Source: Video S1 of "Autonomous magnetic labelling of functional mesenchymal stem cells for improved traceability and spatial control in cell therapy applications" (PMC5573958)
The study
The authors test whether commercial silica-coated magnetic particles (SiMAG, 1000 nm, maghemite core) are suitable for labelling, imaging and manipulating human mesenchymal stem cells (hMSCs), and how the cells respond to them.

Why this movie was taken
It is part of the basic description of how cells and particles behave together. A human bone marrow-derived hMSC line, grown as an adherent monolayer, is filmed in the presence of SiMAG particles. No transfection agent or other carrier is used in the study's labelling procedure. The movie is one greyscale transmitted-light field; no fluorescent marker is visible. The frames carry no clock, scale bar or labels. The dose, frame interval and total duration are not stated for this movie; the study's standard labelling is 10 µg/ml for 24 h in medium with 10% serum.

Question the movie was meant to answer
When hMSCs and particles are incubated together, what happens over time to the particles, and to the shape and behaviour of the cells?

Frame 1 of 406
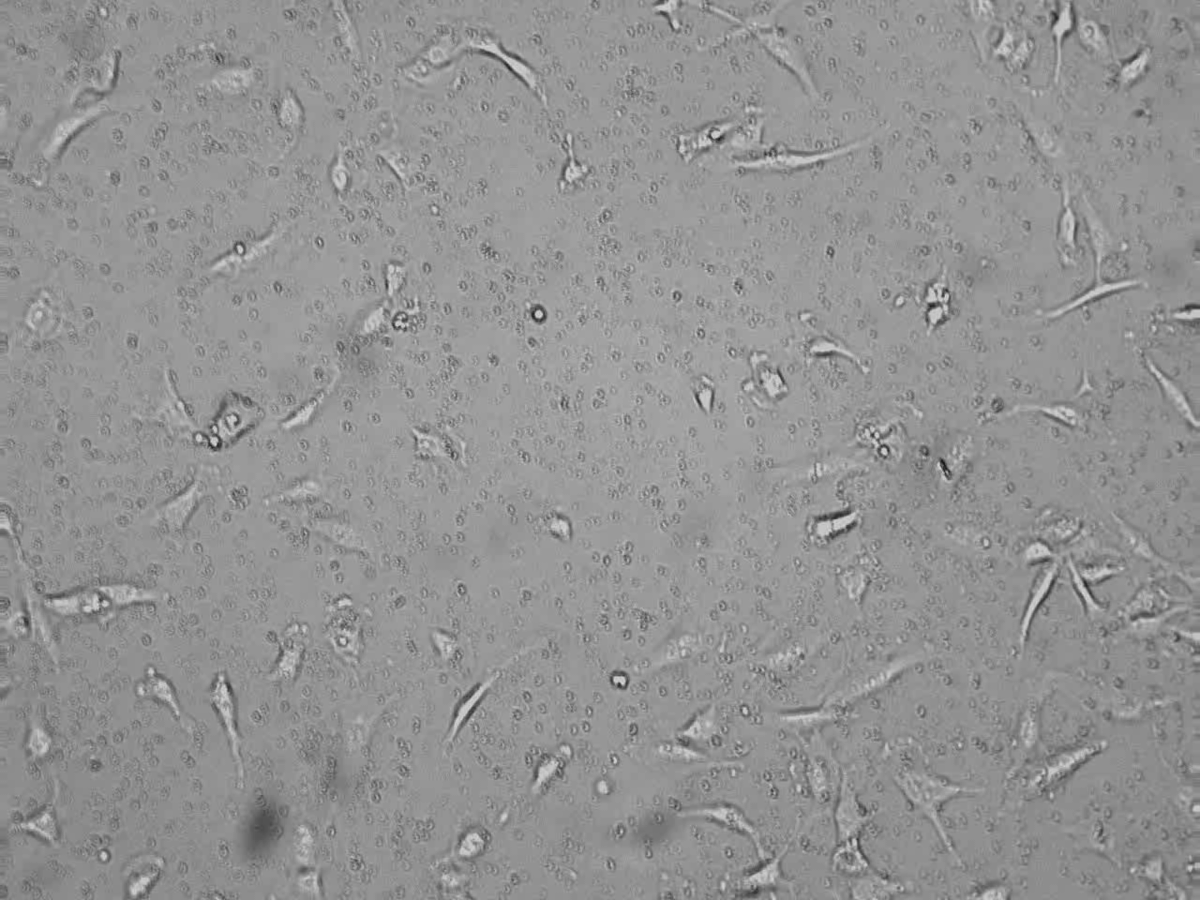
Human mesenchymal stem cells are anchored to the culture surface here and share it with a dense scatter of magnetic particles, most of which are still outside the cells. The cells are sparse and well separated: many are stretched into spindles with long tapering processes, some are broader and flatter, and a few are compact and bright-edged, either poorly spread or rounded up. Spindle shapes with tapered ends are typical of migrating hMSCs, which in other work advance by actin-driven protrusion at the front, integrin adhesion and myosin-driven retraction at the rear.

The small ring-like bodies across the cell-free ground are most likely SiMAG particles, singly or in small clumps, with the rings partly a focus effect. Their dense maghemite cores should make them sediment, and their even spread suggests they have settled without being gathered yet. Serum proteins have probably coated the silica. Some cells already carry granules or clustered bodies, but one transmitted-light frame cannot separate particles inside a cell from those stuck on top, or from vesicles.

With no carrier, uptake would depend on the cells' own contact, membrane engulfment (at 1 µm, probably phagocytosis or macropinocytosis) and vesicle transport. The movie tests whether the cells collect the particles, and whether they keep their shape and motility while doing so.

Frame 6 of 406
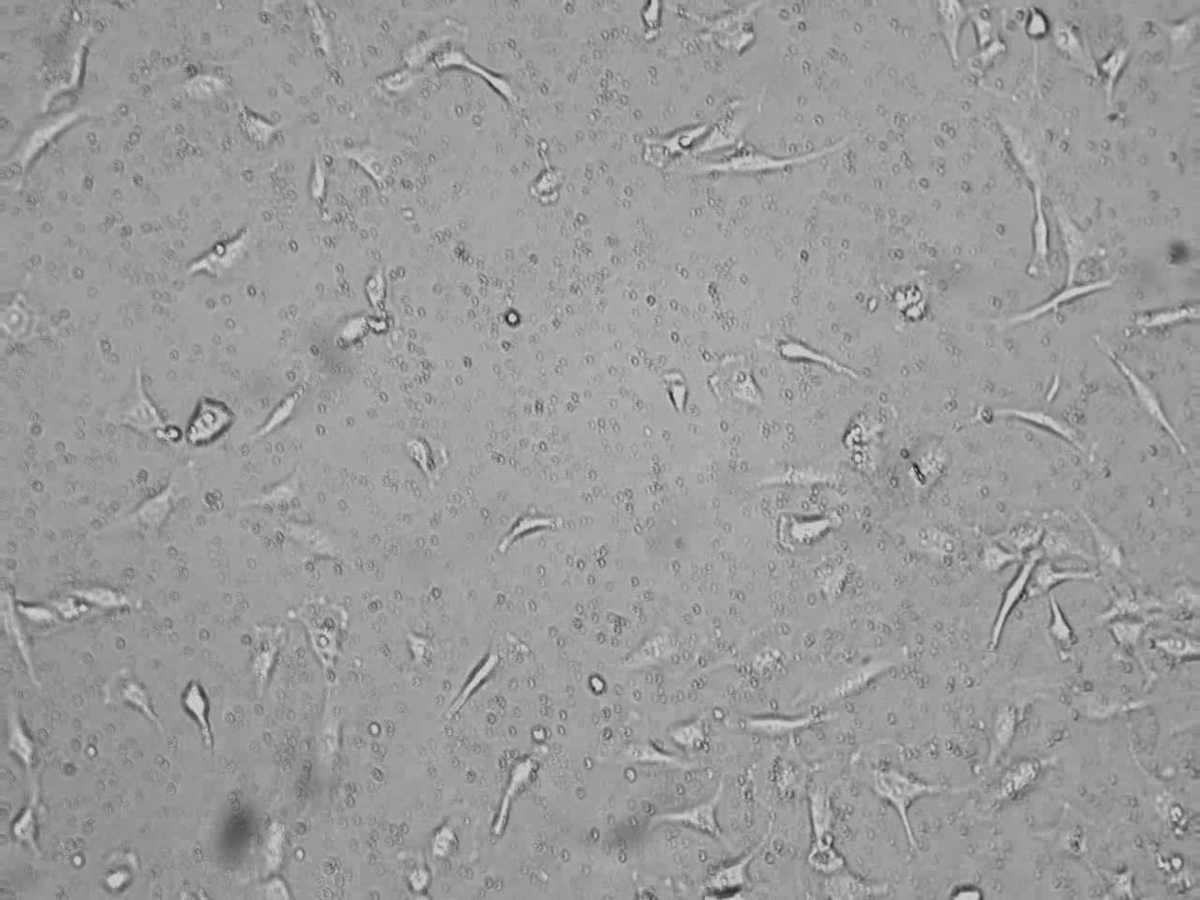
The stem cells are actively remodelling their shape, while the particles between them mostly stay where they settled. The whole field slides sideways together, so that shared shift is not migration. Relative to the fixed particles, the small compact cell in the open centre stretches stepwise into a curved spindle, so it was a poorly spread but living cell. Nearby to the lower left, a long-tailed cell draws in its tail and becomes a plump, bright teardrop, while a neighbour spreads a broader, fan-like front. These changes fit actin-driven protrusion in some cells and adhesion release with myosin contraction in others. Near the top edge, one cell becomes compact and bright on a thin process; retraction or early mitotic rounding could explain it.

The particle pattern on open ground is largely preserved, which suggests resting or weakly stuck particles rather than freely diffusing ones. No clear clearing around cells is visible yet, so cell movement may be what brings membrane and particles together.

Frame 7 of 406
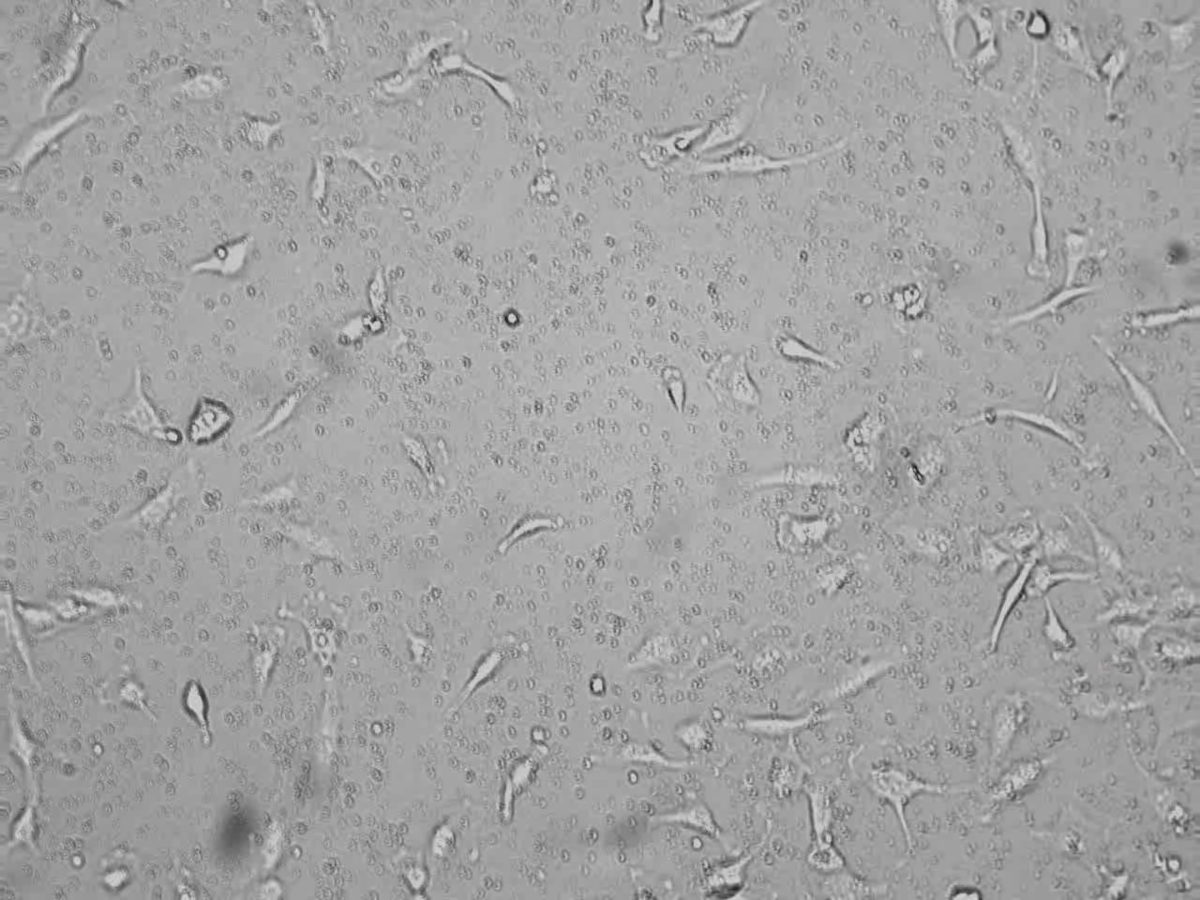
Over this single step the stem cells keep crawling and reshaping, with no sign of wholesale particle collection. The clearest event is retraction: the spindle right of centre pulls in its trailing process and shortens toward a teardrop, and a thin cell near the upper right withdraws one tip. In the lower centre, one elongated cell plumps up at its front while its tail shortens, a pairing that fits front protrusion with myosin-driven release of rear adhesions. Just below, a slender spindle that lies end to end with a plumper cell slides up along its flank. It is a second cell using or passing its neighbour rather than that neighbour's own tail, so cells here glide over one another as well as over the particles.

The multipolar group at the right stays anchored, so neighbours are at different phases of the motility cycle. Several granule-rich cells change outline, but their granules cannot yet be assigned to uptake. Particles on open ground largely keep their arrangement; their crisper look reflects image sharpness, not new particles. Uptake therefore remains unproven, and the particles are not visibly stopping movement.

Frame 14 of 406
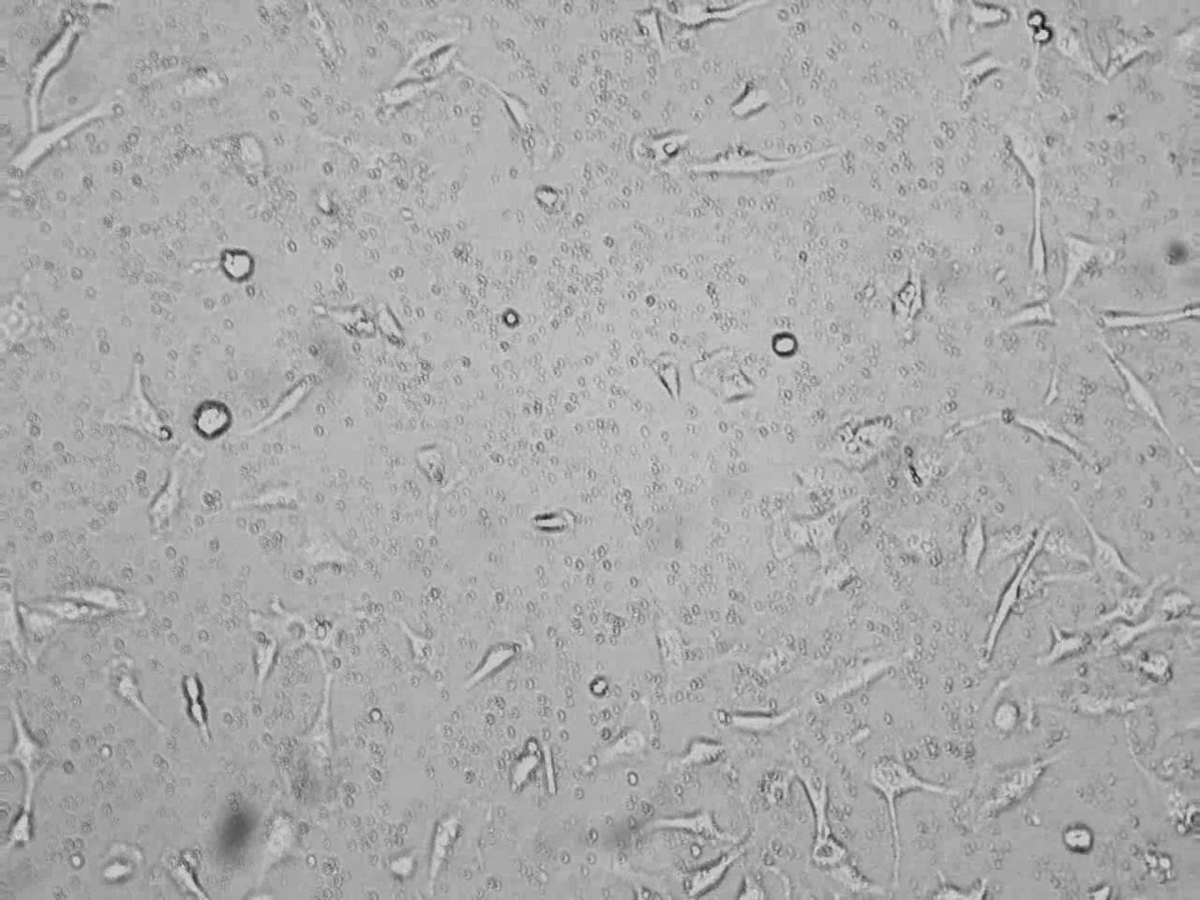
The stem cells are dividing among the particles, so exposure has not blocked mitosis in at least two of them. At lower left, a bright spindle shortens into an oval, splits into a figure-eight pair, and the two daughters are already lengthening along the same axis. At the top right, the compact cell I left undecided also becomes two touching bodies, which supports mitotic rounding. Underneath, loosened adhesions and cortical actomyosin tension probably round each cell, then a contractile ring pinches it in two.

The teardrop right of centre is now a smooth, bright-edged sphere, so its earlier retraction was probably the start of rounding rather than migration. Two cells on the left also round up, one still tethered by a thin strand. These three may be entering mitosis, but detachment or stress remains possible until they split or respread.

Other cells keep crawling and reshaping. Particles on open ground largely hold their pattern, so collection by cells is still limited; division would share any internalised particles between daughters.

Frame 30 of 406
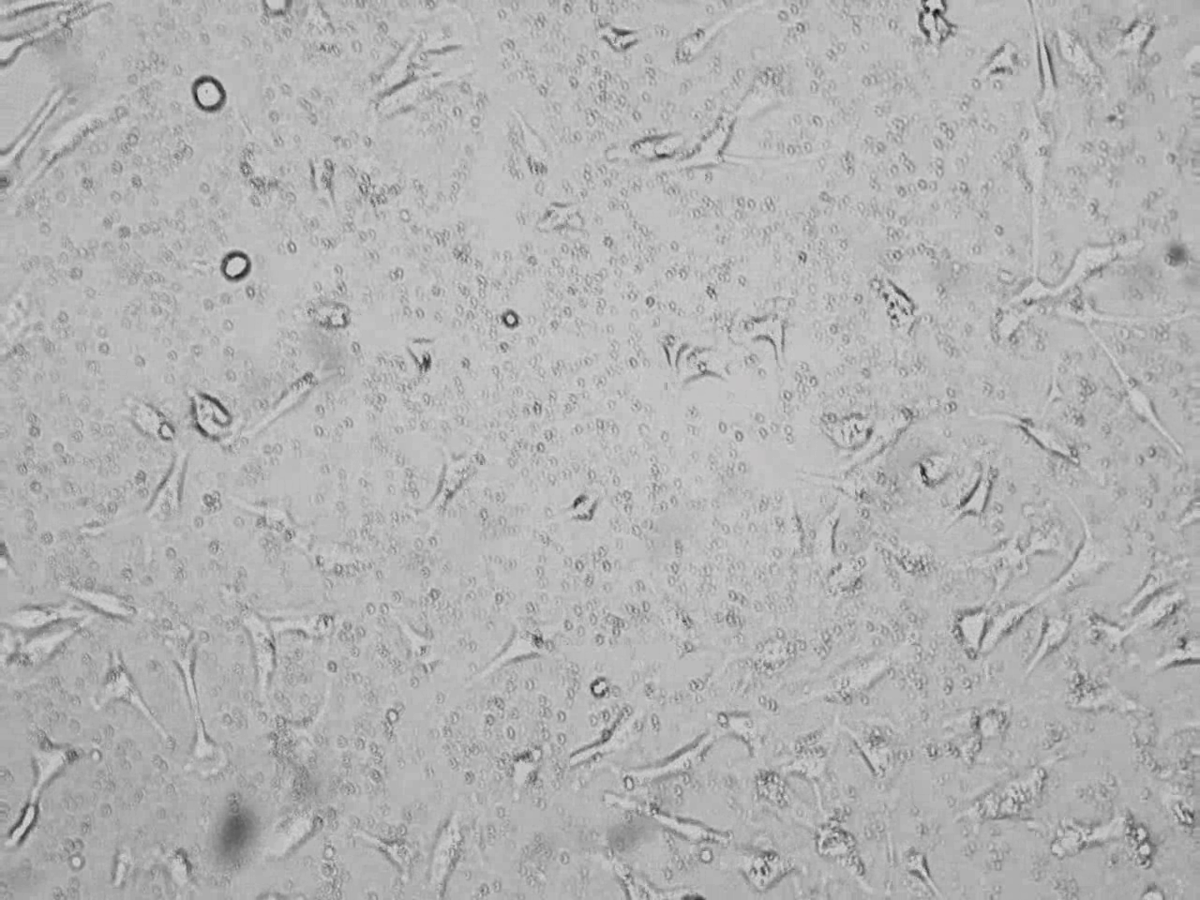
The stem cells complete several divisions and respread among the particles, so exposure is not blocking the exit from mitosis. Two of the three rounded cells I left undecided pinch into figure-eight pairs almost at once. The right-of-centre pair quickly flattens into angular, protrusive daughters, probably as cortical tension falls and integrin adhesions rebuild. The left pair, formed from an unusually large sphere, instead loses its visible cleft and becomes one broad, angular outline around lumpy contents. Either the furrow has regressed, which would leave a binucleate cell, or two daughters are respreading on top of each other; the outline alone cannot decide. Cells near both lower corners also split, and the earlier lower-left daughters form a long spindle pair.

The third rounded cell, at the upper left, stays spherical throughout, much longer than its dividing neighbours, so mitotic delay or loss of adhesion is possible. A flat cell above it has newly rounded.

Open ground keeps essentially all its particles, including between the crowded cells at the right. Some of those cells carry rows of particle-sized bodies along their margins, an early hint of capture where cell and particle touch, though surface sticking would look the same.

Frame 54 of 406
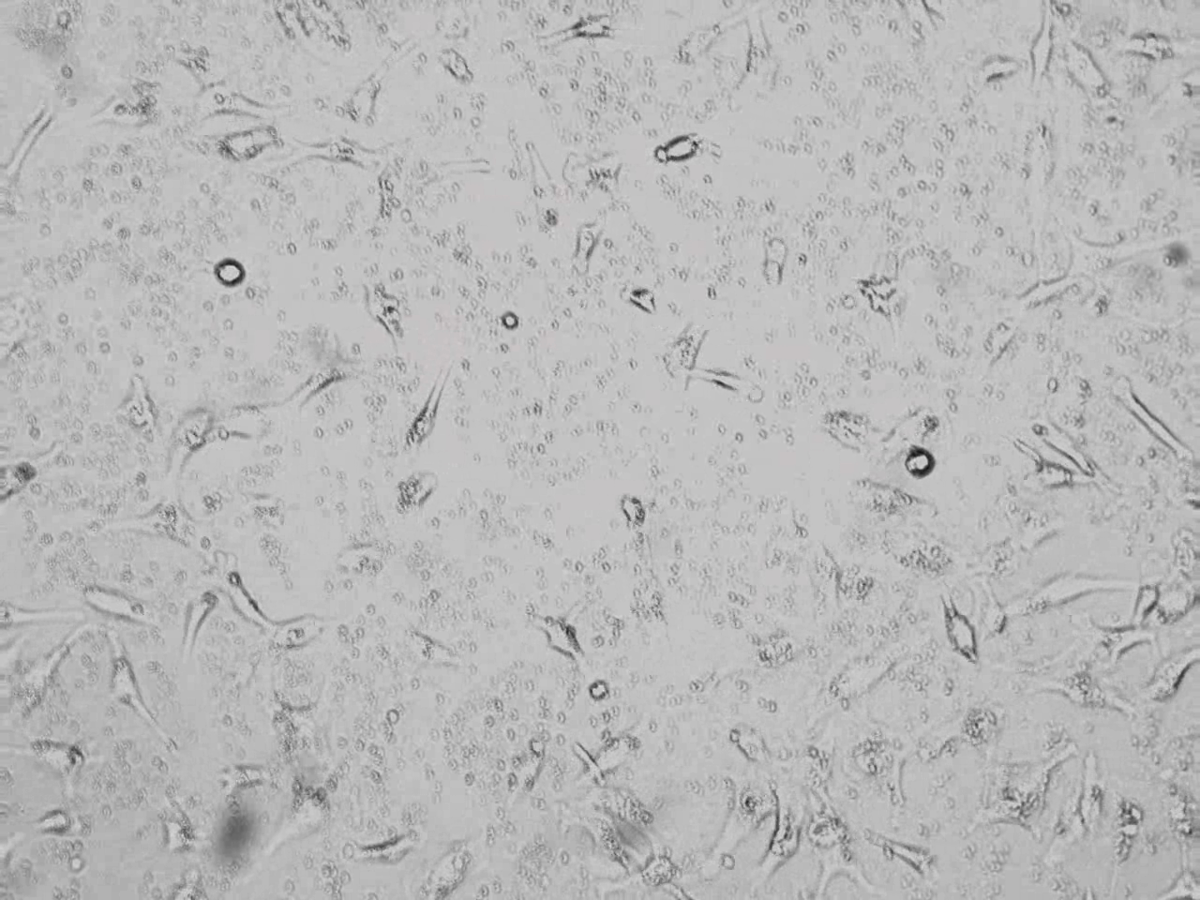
The stem cells continue to proliferate while beginning to carry particle-sized bodies. The newly rounded cell at the upper left pinches into a figure-eight pair and respreads, so its rounding was mitotic. At the right edge, the long bipolar spindle rounds, splits and re-elongates into paired daughters, so cytokinesis and re-adhesion both still work. A crescent-shaped cell right of centre has become a sphere and stays undivided so far. The persistently round upper-left cell has outlasted several complete divisions without splitting or respreading, making mitotic delay, poor adhesion or damage more likely than normal mitosis.

In the left-centre, one compact cell advances downward, drawing out a long tail, and it and several nearby bodies now carry coarse, dark granules that move with them. This strengthens the case for contact-driven collection, probably membrane capture followed by engulfment, although surface-bound particles could look alike. The ground between cells looks patchier, but the background brightens over this interval and hides faint particles, so any loss from open ground cannot yet be judged. Away from the cells, most particles remain in place, arguing against general wash-off.

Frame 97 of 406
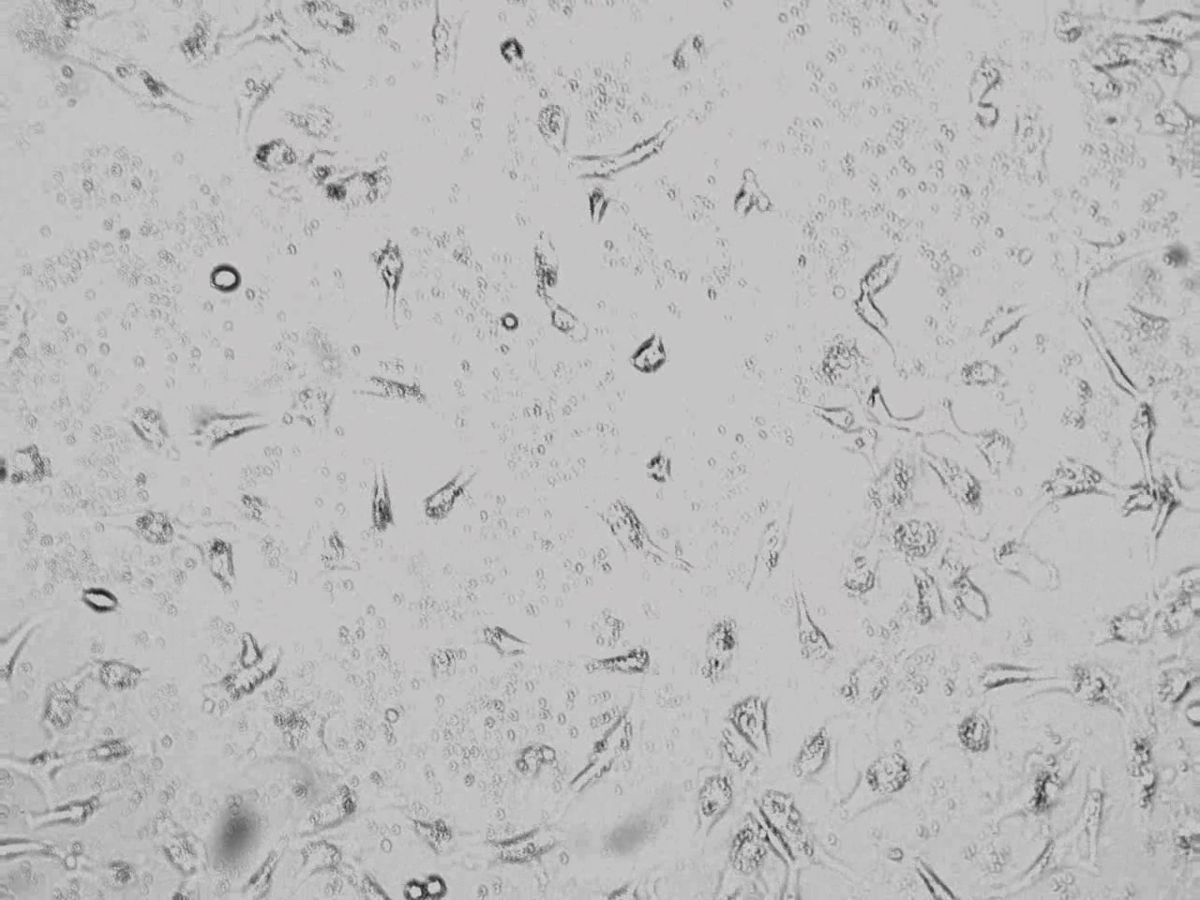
The stem cells are now collecting particles by crawling over them, and the load moves with the cells. A broad cell at the upper left spreads into a sheet studded with particle-sized bodies, then contracts into a dark, granular body. A dark, tailed cell left of centre crawls downward past the particles, taking its coarse granules with it, and many cells at the right are packed with similar bodies. Membrane capture at moving edges, then engulfment and transport toward the cell body, probably drives this, although some particles may still be on the surface. Resting particles look sparse across the centre, but the bright background hides faint ones, so only the gain by individual cells is secure here.

Loading has not stopped division: cells at top centre, lower centre and the left edge round, pinch into pairs and respread, and another pair has just formed at the bottom edge. The right-of-centre sphere also turns lumpy and quickly respreads, consistent with mitosis. The persistently round upper-left cell still does neither, so ordinary mitosis is now very unlikely.

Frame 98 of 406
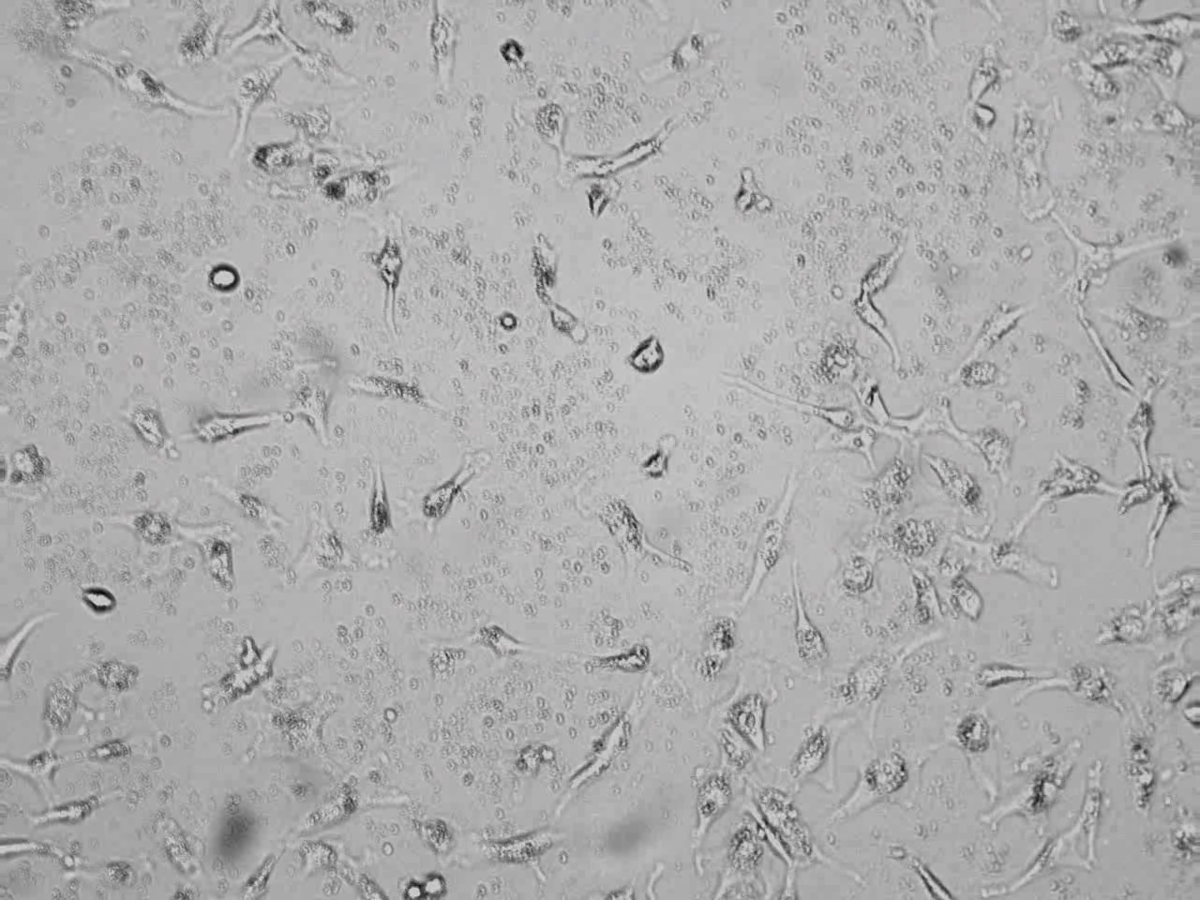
The stem cells barely move over this single step. Bodies, tails and resting particles keep their places, the newly formed pair at the bottom edge is still two touching rounded daughters, and the persistently round upper-left cell is unchanged. The apparent gain in particles and cell edges is fine detail recovered as the image darkens, not new particles or sudden spreading.

That detail shows how the load is arranged. Many cells still extend long, thin processes and pale, blunt or fan-shaped ends, while coarse granules concentrate in the cell body, as in the tailed cell left of centre and the multipolar cells at the right. This fits captured particles being carried inward, probably by rearward actin flow on the surface or by dynein-driven vesicles after engulfment; the frame cannot separate these. Loaded cells therefore remain adherent and polarised.

It also shows how far collection has really gone. Compared with an early frame of similar brightness, open ground has lost only about a tenth of its particles overall. The loss is local: about a quarter among the crowded right-hand cells, and almost none in the left-centre.

